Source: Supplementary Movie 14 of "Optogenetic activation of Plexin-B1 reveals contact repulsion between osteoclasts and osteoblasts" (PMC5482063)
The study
The authors build optoPlexin, a light-controlled version of the guidance receptor Plexin-B1, and use it in cultured mouse MC3T3-E1 osteoblastic cells to study how this receptor affects cell shape and migration. OptoPlexin joins the plant photoreceptor Cry2, a fluorescent protein and the intracellular part of Plexin-B1. Blue light is meant to cluster it and bring it to a membrane-anchored partner, CIB-CAAX.

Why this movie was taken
Other movies light only a small spot in one protrusion; here the whole cell is illuminated, for comparison. Left, DIC, showing cell shape. Right, optoPlexin fluorescence (probably the mCherry-tagged form, imaged by TIRF, which favours signal near the coverslip) in pseudocolour, from purple (low) to red (high), scale 1.0 to 8.0. The clock, read as min:s, runs from -02:30 to 07:30, about 10 s per frame; blue light presumably starts at 00:00. The scale bar is unlabelled, probably 10 µm.

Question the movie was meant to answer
Do the cell's shape, edges and movement, and the optoPlexin signal, change when the whole cell is illuminated, and if so how and when?

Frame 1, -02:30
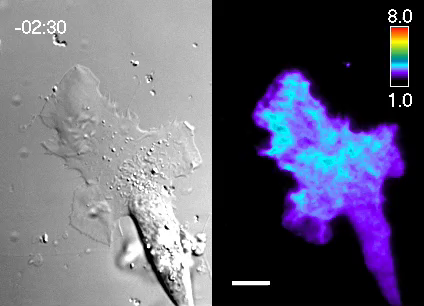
This osteoblastic cell is poised between several protrusions, with optoPlexin still at a low baseline before the presumed blue-light start. Such cells normally spread by polymerising actin behind the membrane and anchoring new lamella through integrin adhesions, while Rho-driven myosin contraction pulls other edges in. In other work, Sema4D clusters Plexin-B1, whose intracellular part then acts as a GAP on Ras-family GTPases such as Rap, weakening adhesion, and recruits RhoGEFs through its C-terminus, activating RhoA. Here, light should replace the ligand: Cry2 clusters and binds CIB-CAAX, bringing the plexin domain to the membrane everywhere at once, which tests whether a cell without a spared side retracts all round or repolarises.

For now, the cell spreads thin lamellae in at least three directions from a thick, vesicle-rich body that narrows into a long extension. Folds on one flank of the longest lamella suggest ruffling, and fine spikes along the concave margin between lobes are probably filopodia or retraction fibres. OptoPlexin is low and mottled across the spread region, without strong enrichment at any edge, as expected for largely unrecruited protein. It looks weaker in the thick extension, probably because that part sits farther from the coverslip under TIRF.

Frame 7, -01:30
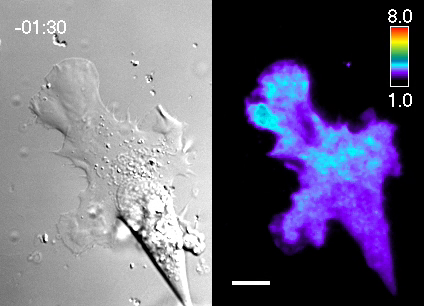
Before the presumed light onset, the cell is already remodelling itself: protrusion and retraction run side by side, so later edge movements must be judged against this baseline. The leading lamella pushes forward and rounds into a smooth fan while the folds on its flank flatten away, probably as actin polymerisation carries the edge over new adhesions. Below it the flank is drawn in to a narrower neck, and on the opposite side the lobe ruffles, then pulls back, leaving spikes that are probably retraction fibres and an upturned flap. The small rear lobe creeps outward. The thick body moves forward and its tail narrows: the tip lies out of view, but the part touching the coverslip recedes toward the body, consistent with myosin-driven tension behind advancing adhesions.

OptoPlexin shows no general rise, as expected for unrecruited protein. One patch brightens on the leading lobe's flank, while the neck and the region over the advancing body dim. Under TIRF this probably reflects changing contact with the coverslip or local thickness rather than plexin recruitment.

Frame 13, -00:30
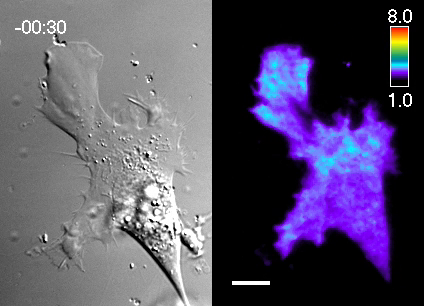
The cell is committing to one front before the presumed light onset: the leading lamella keeps advancing and becomes longer, narrower and blunter, while its outer flank draws in and thickens into a folded rim. Actin assembly is probably becoming concentrated at the tip as side adhesions release.

The small rear lobe, which had been creeping outward, now loses its smooth fan shape. It crumples into ruffles and spikes, and its outer rim fades from the optoPlexin image, probably because the membrane lifts off the coverslip. The opposite lobe's flap folds into a spiky ruffle, with more fine projections around it. The thick body flattens forward and its vesicles spread out. The tail still runs out of view, so it remains anchored, but it keeps narrowing and its coverslip contact keeps receding, as expected if tension is building behind the new front.

OptoPlexin still shows no general rise. The bright flank patch shrinks and dims as that edge withdraws, which fits changing contact or thickness better than lasting recruitment. Local collapse therefore occurs here without the intended stimulus.

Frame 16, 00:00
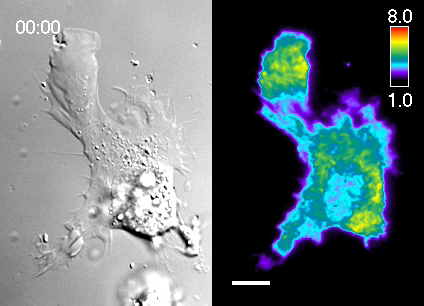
OptoPlexin has begun to join the ventral membrane across the whole cell. Its TIRF signal stays at baseline through -00:10, then rises by about half within a single frame, consistent with fast Cry2–CIB binding and suggesting light was already acting by 00:00. The rise is uneven, from about a quarter under part of the thick body to about double at the rear corner, and a bright speck outside the cell does not change, so it is not just a brighter exposure. Signal is now strongest in the leading lamella and the rear corner and weaker at thin margins, the neck and that patch beneath the body. The patch probably lies under the nucleus, where little cytosolic optoPlexin is available to recruit.

Shape has not yet responded. The front still advances, and the folded flap on the opposite lobe opens into a ruffled sheet. The largest retraction came before recruitment: the tail released its anchor and recoiled into the body by -00:10, leaving a blunt rear. This probably reflects stored myosin tension overcoming weakened adhesion, so the rear collapse cannot be credited to plexin. Any Rap or RhoA response must act downstream, more slowly than recruitment.

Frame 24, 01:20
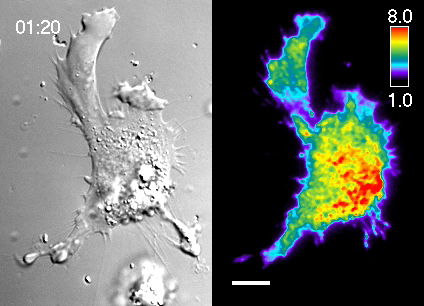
The cell begins to pull in most of its margins within about 30 s of recruitment, while its front extends for roughly a minute before stalling. The leading lamella narrows from both flanks, leaving fine fibres on the outer side. Its tip pushes on until about 01:00, becoming pointed, then stops and turns into a hook. The opposite lobe's sheet folds into a thick crumpled ruffle, the spiky rear lobe gathers into rounded swellings on a thin strand, and the body's rear corner rounds off, leaving retraction fibres. This fits Rap inactivation loosening adhesions while RhoA–myosin contracts the cortex, though similar local collapse occurred before light, so plexin's contribution remains uncertain.

OptoPlexin keeps accumulating under the body. It peaks first at the rear corner around 00:30, then spreads inward, filling the presumed nuclear shadow. That delay suggests lateral membrane diffusion plus slower cytosolic delivery. The lamella is brightest by about 00:10 to 00:20, then dims as it narrows, probably because its membrane partly lifts off the coverslip or recruited protein moves away.

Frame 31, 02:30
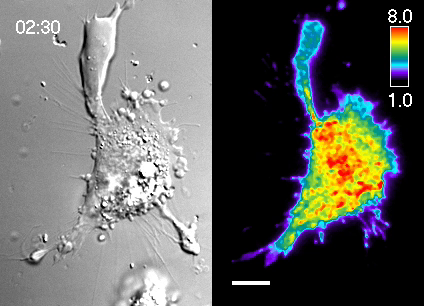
The cell is now retracting along nearly every margin in view, so the response has become general, although a thin process from the leading lamella runs out of sight. The lamella's outer flank peels away fastest between about 01:40 and 02:10, leaving a fan of retraction fibres and a thick-edged stalk on a thin neck. Its broad tip, already stalled, squares off as the hook is drawn into a thin tether, so the front probably pulls against remaining anchors.

The opposite lobe's ruffle breaks into rounded, bleb-like swellings, and similar ones line the body's nearby flank. Blebs commonly form when cortical tension drives membrane off the actin cortex, so this supports RhoA–myosin contraction more than adhesion loss alone. The body keeps nearly all of its footprint, so adhesion there persists.

OptoPlexin stays high but redistributes: the rear-corner peak fades while the centre and neck base brighten. Membrane gathering at the narrowing neck and closer coverslip contact probably contribute, so this need not mean fresh recruitment.

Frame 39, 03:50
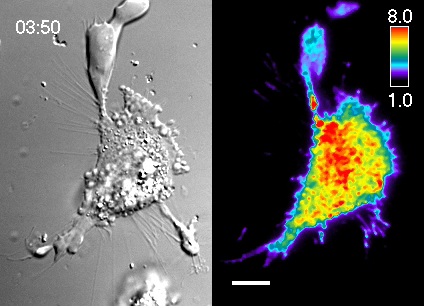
The cell is contracting mostly in its cortex while its basal footprint holds. The opposite lobe's large swellings give way to a grape-like cover of small blebs, and new blebs cluster on the body's outer flank by 03:40. That fits continuing RhoA–myosin tension, with actin probably reassembling under each bleb to limit its size. The small rear lobe unfolds into smooth little flaps, so local membrane spreading is not abolished.

The neck thins and becomes beaded. OptoPlexin falls in the lamella's proximal part, probably as it lifts from the coverslip, but concentrates at the neck base and, by 03:50, in a bead farther out, which gathered membrane or closer coverslip contact could explain. Beneath the body, the centre brightens modestly.

Beyond the lamella's tip, the thin tether becomes a rounded lobe with weak optoPlexin signal. Squeezed cytoplasm may be filling it, or a distal part previously outside the field may be recoiling inward.

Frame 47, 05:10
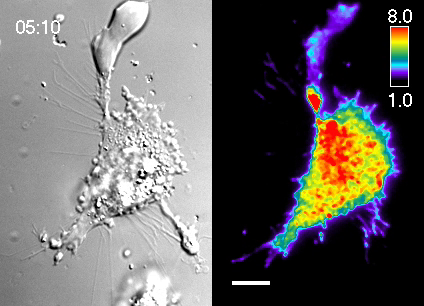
The cell is still contracting, but the lamella is now parting from the body rather than being drawn into it. Its wide base recedes outward, leaving a longer, beaded neck, while its squared, spiked tip rounds off and merges with the swelling distal lobe. Cytoplasm is probably being squeezed or pulled outward, which favours the filling explanation offered earlier, though recoil toward a distal anchor could contribute. OptoPlexin signal falls along the lamella and extends farther into the lobe, consistent with shifting coverslip contact.

The neck bead keeps growing, its brightest area roughly tripling, and its bright link to the lamella fades by about 04:20. The bead now lies under the neck and its outer side, so a small patch of membrane settling onto the coverslip there, or gathered membrane held by a residual adhesion, could explain this without fresh recruitment.

Blebs still cover the opposite lobe and outer flank, and the small rear lobe's flaps collapse into rounded swellings, so its spreading was transient. The body's basal footprint barely changes, and optoPlexin remains high there: sustained recruitment has not released central adhesion.

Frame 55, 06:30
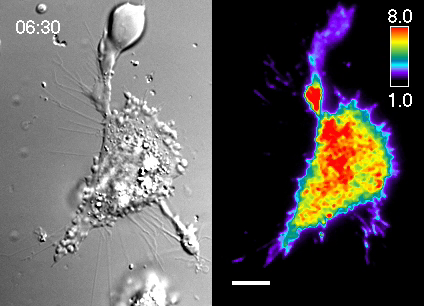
The cell is now rounding up its severed-looking lamella while the body stays anchored. The lamella's proximal part thins into a stalk as the distal lobe fills into a smooth ball, so cytoplasm is probably being squeezed outward under cortical tension. OptoPlexin beneath the lobe stays weak and hardly changes as it rounds, so the ball keeps a slight coverslip contact and the filling is mostly above it.

At the neck, the cell spreads a small, thin sheet outward among the old retraction fibres, clear by 06:20, and the bright optoPlexin bead broadens directly beneath it. The bead is therefore probably the sheet's adherent underside, spread perhaps by local actin assembly. High optoPlexin evidently does not forbid some spreading.

One rear extension narrows, becomes covered in small blebs and draws in from its outer branch, leaving a remnant behind; the stalked one holds. The body's blebs persist at its margins, and its footprint and high optoPlexin barely change, so contraction continues without central detachment.

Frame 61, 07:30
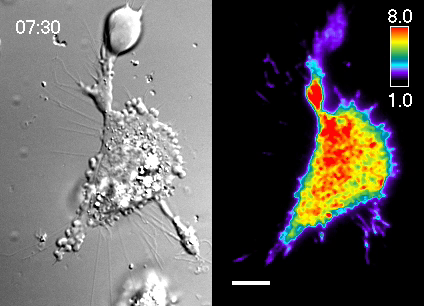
The cell has settled into sustained contraction, with cortical blebbing over an adherent base and no new leading edge by the end of the movie. Along the rear extension, blebs change size and position from frame to frame and gather into an outer cluster as the link to the body thins. This turnover fits repeated pressure-driven detachment and actin reassembly under myosin tension. Larger blebs also line the adjacent flank beside a taut, straight margin, probably supported by an actin bundle.

The outer part of the small sheet at the neck folds into a thick, branched projection that is absent from the optoPlexin image, so it has probably lifted off. The sheet's base stays against the neck, over the still-bright bead, so spreading has stopped but that patch remains attached. The distal ball shrinks slightly and shifts toward the body, leaving spikes at its far side, so recoil now outweighs filling there.

OptoPlexin stays high beneath the body and in the neck bead. Whole-cell recruitment is thus followed by broad margin collapse without central detachment, although retraction before light and the lack of a control in this movie limit attribution to plexin.

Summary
Plexin-B1's intracellular part is thought to loosen adhesion by inactivating Rap (PMC3787391) and to raise contractility through RhoGEFs and RhoA (PMC4138210). OptoPlexin brings it to the membrane via Cry2–CIB binding. Before light (-02:30 to -00:10), the cell was already remodelling: one lamella advanced, other lobes ruffled and collapsed, and the tail recoiled. At 00:00 optoPlexin's TIRF signal rose by about half across the cell within one frame and by about three quarters by 00:20, then filled in beneath the body over about 80 s. Margins began pulling in about 30 s after recruitment, while the leading tip advanced until about 01:00. By 02:30 the lamella had become a stalk on a thin neck, retraction fibres marked former edges, and blebs appeared. Blebbing then spread and persisted, probably reflecting RhoA–myosin tension. The lamella's cytoplasm gathered into a distal ball by 06:30, still linked to the body. At 07:30 the body remained attached, with high optoPlexin and no new leading edge.

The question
Yes, all of them change, but the movie answers only partly, because it cannot assign the cause. OptoPlexin changes clearly and first: the -00:10 and 00:00 frames show the jump, and 02:30, 05:10 and 07:30 show that it lasts. Edges and shape follow, with margins retracting by 01:20, the lamella stripped to a stalk by 02:30, and blebbing through 07:30. Directed advance stops after about 01:00, with only local spreading (about 03:50 and 06:20) and some distal filling. Attribution stays uncertain: frames from -01:30 to -00:10 show retraction before recruitment, and this single cell has no light-only or inactive-plexin control. Companion movies help. In Movie 9 the wild-type signal rises within 30 s while a D393A mutant, presumably light-insensitive, stays flat. In Movie 11, lit at one spot, the cell withdraws the lit lobe and spreads another, whereas this fully lit cell makes no new front. Sustained blebbing, absent beforehand, is the strongest sign of a new state.

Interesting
First, the body keeps roughly nine tenths of its basal footprint from 02:30 to 07:30 despite high optoPlexin, while the margins collapse. Mature central adhesions may resist plexin signalling, or contraction may reinforce them. In Movie 16, myosin light chain accumulates near the lit side, which fits contraction. The observation is firm, the cause a guess. Imaging paxillin and a Rap activity reporter, with GAP-dead or RhoGEF-binding mutants, would help.

Second, optoPlexin fills the presumed nuclear shadow more slowly than the surrounding membrane. A shallow cytosolic pool under the nucleus could delay supply, leaving lateral diffusion to fill the gap. I am moderately confident; a nuclear marker, photobleaching and a plexin-free Cry2 construct would test this.

Third, a saturated optoPlexin bead persists at the neck, directly beneath a small sheet that spreads there by about 06:20. It is probably the sheet's adherent underside, though gathered membrane or clustered receptor could add to it. A membrane dye ratio, with adhesion and actin markers, would separate them.

